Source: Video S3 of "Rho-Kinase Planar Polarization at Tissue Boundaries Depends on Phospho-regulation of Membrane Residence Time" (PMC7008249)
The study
The authors examine how Rho-kinase (Rok), an activator of myosin II, is distributed and exchanged at apical cell junctions in the salivary gland placode, an epithelial primordium of the living Drosophila embryo, and how the apical protein Crumbs relates to this.

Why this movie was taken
It is an example of fluorescence recovery after photobleaching (FRAP) at a junction of an inner placodal cell; a companion movie shows a junction at the placode boundary. The embryo (stage 11-12) carries Rok tagged at its own gene with mNeonGreen (mNG-Rok, green; brighter means more Rok). A small circular region of the apico-lateral membrane is bleached with a 488 nm laser. Spinning disk confocal, 60x objective, stack about 2 µm thick. Single panel; the printed clock runs from 0 to 45 sec over 46 frames, although the methods give intervals of about 0.5-0.75 s. The bleached spot is not marked in the two frames seen, and it is unsure which frame the bleach falls in. No scale bar is visible.

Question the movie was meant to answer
How does mNG-Rok signal at a bleached spot on an inner cell junction behave over time?

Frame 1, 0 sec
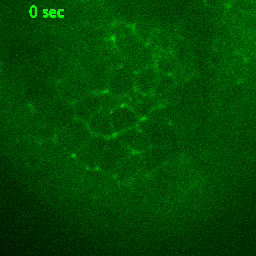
The salivary gland placode is a flat patch of epithelial cells that constrict apically and invaginate to form a tube. Neighbouring cells are joined by adherens junctions, which anchor apical actomyosin. From other work, Rho-GTP recruits and activates Rok, which phosphorylates the myosin II light chain and so drives contraction. Also from earlier work, Crumbs, through aPKC, is thought to limit Rok's hold on the membrane, and where Crumbs is low, as at the placode boundary, Rok and myosin accumulate.

Rok shuttles between cytoplasm and cortex, so a steady junctional signal can hide rapid exchange. Bleaching destroys fluorescence but leaves the protein in place, so recovery at the spot will require unbleached Rok to arrive, by binding from the cytoplasm or moving along the membrane. Its speed and extent will report how readily Rok turns over at an inner junction.

At this moment Rok is unevenly loaded on the cortex: it outlines a few cells almost continuously, concentrates in short junctional stretches and puncta, some apparently at vertices, and is faint along other contacts. The diffuse signal between them probably includes a cytoplasmic pool, along with out-of-focus light. No gap can be confidently assigned to bleaching, because Rok is naturally patchy, so this frame alone cannot show whether the bleach has occurred.

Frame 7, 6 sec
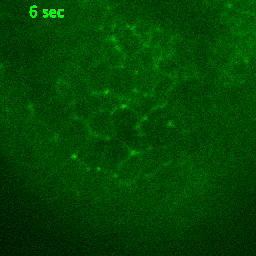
The junction along the lower side of the central, Rok-outlined cell has now lost its visible Rok, and this is almost certainly the bleach. From 0 to 5 sec Rok held this contact as a nearly continuous line with a bright punctum at one end; between 5 and 6 sec both went dark, while Rok stayed on the junction beyond the punctum and on the cell's opposite edge. The contact and vertex beyond the other end dimmed by about a quarter in the same step, so the laser probably clipped them too. A loss this abrupt and local fits the laser better than dissociation or contraction, since the cell outline barely moves. The 0 sec frame was therefore taken before the bleach.

The Rok molecules and the contact itself are presumably still in place, only dark. The steady signal beforehand suggests that Rok binding and release were roughly balanced there, without revealing how fast either was. Cytoplasm beside the gap also looks slightly darker, so some soluble Rok was probably bleached too. No recovery is visible yet; from here, returning signal would report the arrival of unbleached Rok.

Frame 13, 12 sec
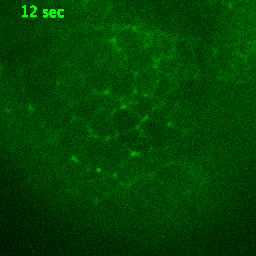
Rok is already returning to the bleached junction. In the first six seconds a thin, weak line grows back, and by 12 sec it stands at nearly half of its pre-bleach contrast over the cytoplasm, up from less than a tenth just after the bleach. Single frames are noisy, so the return is clearest when neighbouring frames are taken together. The middle of the contact gains within about four seconds, the part next to the bleached punctum a little later, and the punctum itself has begun to reappear.

So part of the Rok here exchanges within seconds. Dark Rok probably leaves and unbleached Rok binds from the cytoplasm; spreading from the less bleached end is also possible, and this lag cannot separate the two. In follicle cells, cortical Rok recovers both from the cytoplasm and by moving along the cortex, with a half-time near 15 seconds for a larger spot (PMC5865161).

Rok persists at the vertex-like puncta and on the central cell's opposite edge, so its overall pattern is stable. The whole field has faded by several per cent through imaging, which would hide a little of the recovery.

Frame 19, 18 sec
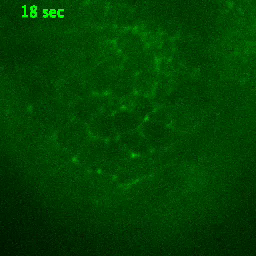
Rok now holds a faint but continuous line along the bleached junction, still thinner and weaker than before the bleach. Through 12 to 17 sec its contrast stays at nearly half of the original, and a small Rok punctum has grown back where the bright one was bleached, to about two-fifths of its former strength. At 18 sec the line weakens again, which may be noise, a focus change or real loss.

The early rise followed by levelling suggests that one pool of Rok at this inner contact turns over within seconds, while the rest exchanges more slowly or has not been replaced. Rok returns along most of the line as well as at its ends, which suits binding from the cytoplasm at many sites, although movement along the membrane could contribute.

Elsewhere, Rok becomes clearer along a bent contact above the central cell and, late in the interval, along one well below it, while the punctum on the central cell's opposite edge dims. This may be local Rok redistribution or a small focus change, so these neighbours are imperfect references.

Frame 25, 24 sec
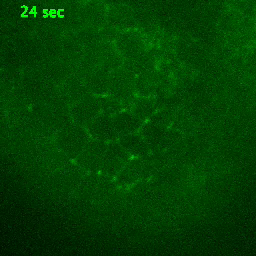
Rok's return to the bleached junction has stopped short, and the contact now carries less Rok than a few seconds ago. The faint line drops from nearly half to about a third of its pre-bleach contrast and stays there through 24 sec, thin and broken in single frames. The end punctum stops gaining and dips slightly.

A fall after partial recovery is not expected from exchange alone at a steady contact. Rok may be leaving this junction faster than it binds, or the junction may have tilted slightly out of focus. The vertex at the other end, which was only partly bleached, now shines as strongly as before the bleach, which suggests that unbleached Rok can reach this neighbourhood. A general shortage therefore looks less likely, unless that vertex gained from focus.

Elsewhere, Rok keeps its main puncta and short junctional stretches, so the overall pattern outlasts the smaller fluctuations. On the bent contact above the central cell, one arm fades while the other stays distinct, and the lower contact looks more broken. Cell outlines barely change, so contraction is not the obvious cause of the weak line.

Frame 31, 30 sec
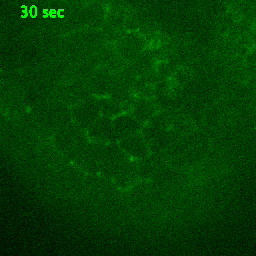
Rok on the bleached junction holds a low, flat level, about a third of its pre-bleach contrast, about 24 seconds after the bleach. The line stays thin and the end punctum persists without a sustained gain. A quick partial return followed by a plateau suggests that only part of the original signal has been replaced by readily exchanging Rok.

The clearest change is on the central cell's opposite, unbleached edge, where Rok goes from a punctum with a faint tail to a short continuous line between about 27 and 29 sec, and keeps most of it at 30 sec. If this is real recruitment, Rok can load onto a contact within seconds, perhaps after a local rise in Rho activity. The cell would then still have bright Rok available, so the low plateau would reflect slow exchange or fewer occupied sites at the bleached contact rather than a general shortage.

A small tilt through focus could also explain the gain, since Rok on the cell's flanking contact, and at the vertex it shares with other cells, dims by 30 sec. The cell outline hardly changes, so no contraction is evident.

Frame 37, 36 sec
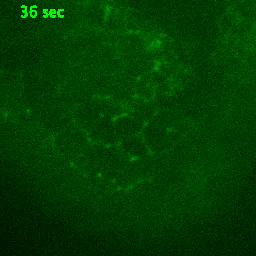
Rok on the bleached junction has stayed on its low plateau for another six seconds, at about a third of its pre-bleach contrast some 30 seconds after the bleach. The line is thin enough to vanish in some single frames, and the end punctum is no clearly stronger. Return therefore seems to have stalled after the first seconds. The missing signal could be Rok that exchanges slowly or Rok that left and was not replaced; a smaller bright pool after the bleach could also lower the ceiling.

On the central cell's opposite edge, Rok keeps its short line throughout and becomes denser at one end, where the line now bends round the corner. This persistence makes brief flicker an unlikely explanation for the earlier gain, though not a lasting focus shift.

In the cell across the bleached contact, Rok becomes a little clearer along one flank by 36 sec, while changes on the other are within the noise. The outlines change little, so contraction is not evident.

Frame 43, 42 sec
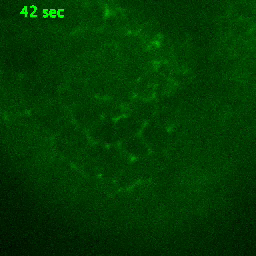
Rok on the bleached junction stays at about a third of its pre-bleach contrast about 36 seconds after the bleach, as a thin, weak line. With six more seconds adding nothing clear, the plateau looks secure for this junction. The end punctum has strengthened slightly since 30 sec, but a neighbouring unbleached punctum has done the same, so this may not be exchange.

Meanwhile, the central cell's flanking contact, which meets the bleached junction at its other end, fills in from a punctum with a faint tail to a short continuous line from about 39 sec. This contact was itself dimmed by the bleach, so the gain is partly a return toward its earlier level. Rok gained there has not visibly strengthened the bleached line, which gives no support for fast sliding along the membrane, unless the gain is only a focus shift.

Rok persists on the central cell's opposite edge and on the flank of the cell across the contact that had become clearer. The two cells sharing the bleached junction outline slightly smaller areas than earlier, the lower one more so, which could be a little apical constriction or a tilt.

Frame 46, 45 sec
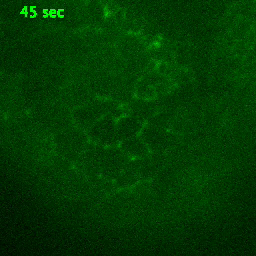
The bleached junction ends the movie with only a weak line of Rok, still about a third of its pre-bleach contrast some 39 clock seconds after the bleach. The end punctum has done better, reaching just over half of its original strength, with a late gain that an adjacent unbleached punctum partly shares. Rok therefore exchanges at this vertex-like site too, so its brightness need not mean that Rok is locked there.

The central cell's opposite edge and flanking contact keep their Rok lines. In the cell across the contact, one flank stays lined with Rok, while the other is faint in the last frame alone, too brief a change to call release. The two cells sharing the junction end with outlines perhaps a tenth to a fifth smaller than earlier, so slight apical constriction is possible, though tilt could also do this.

One part of the signal came back within seconds and the rest did not. Either a second pool exchanges slowly, or Rok left and was only partly replaced. If high Crumbs shortens Rok's stay at inner junctions, the fast part would be expected. Choosing between these needs bleach-corrected curves from many junctions, compared with the boundary.

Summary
In the salivary gland placode, Rok at apical junctions activates myosin II. Its local amount depends on how fast it binds and leaves the cortex. Before the bleach (0 to 5 sec), Rok formed a nearly continuous line along the lower side of a central inner cell, although its loading elsewhere was patchy. Between 5 and 6 sec that stretch and its bright end punctum went dark, and the contact beyond the other end dimmed by about a quarter, as expected if the laser destroyed fluorescence without removing the contact.

Rok began to return within two or three seconds. By 12 to 17 sec a faint continuous line stood at nearly half its pre-bleach contrast; it then fell to about a third and stayed there to 45 sec. The end punctum regained just over half of its strength. Meanwhile, Rok formed a short line on the central cell's opposite edge from about 27 to 29 sec, and refilled the partly bleached flanking contact from about 39 sec. The two cells sharing the bleached junction shrank slightly in outline late on, from mild constriction or tilt.

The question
Mostly answered for this junction. mNG-Rok recovered quickly but incompletely: compare the full line at 5 sec, the gap at 6 sec, the faint line at 12 to 17 sec, and the weaker line that persists at 24, 36 and 45 sec, which is best seen by averaging neighbouring frames. Half of the early rise came within about three clock seconds. One pool of Rok therefore exchanges fast here; the missing part may exchange slowly, or may have left without being replaced. A bleached cytoplasmic pool and focus shifts could also lower the plateau. In the companion movie, one boundary junction recovers more slowly but further, still rising some 20 seconds after the bleach and ending at roughly three quarters of its original contrast. That fits a shorter stay for Rok at inner junctions, but two junctions prove nothing. The clock may differ from the intervals in the methods, so I would not quote a rate, and Crumbs is not imaged.

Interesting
1. The recovered line falls from nearly half to a third of its original contrast after about 17 sec, then holds. Rok may have been leaving this contact faster than it bound, for example as local Rho activity fell. Confidence is low, because tilt through focus could mimic it. Image a Rho sensor with Rok, plus a membrane marker and full stacks.

2. Rok builds a lasting line on the central cell's opposite edge in about two seconds (27 to 29 sec) while the bleached contact stays flat, and later gain on the flanking contact (from 39 sec) does not strengthen it either. Loading may be set contact by contact, with little sliding between them. Confidence is low to moderate. Photoactivate Rok on one contact and follow its spread, or bleach spots of different sizes.

3. Rok persists at some puncta, notably one below the bleached junction from 0 to 45 sec, yet the bleached end punctum regains signal. Vertex-like sites may stay bright by capturing Rok often rather than by holding it. I am fairly sure of the persistence, less so of the location. Co-image a tricellular junction protein such as Sidekick and bleach the puncta separately from the lines.

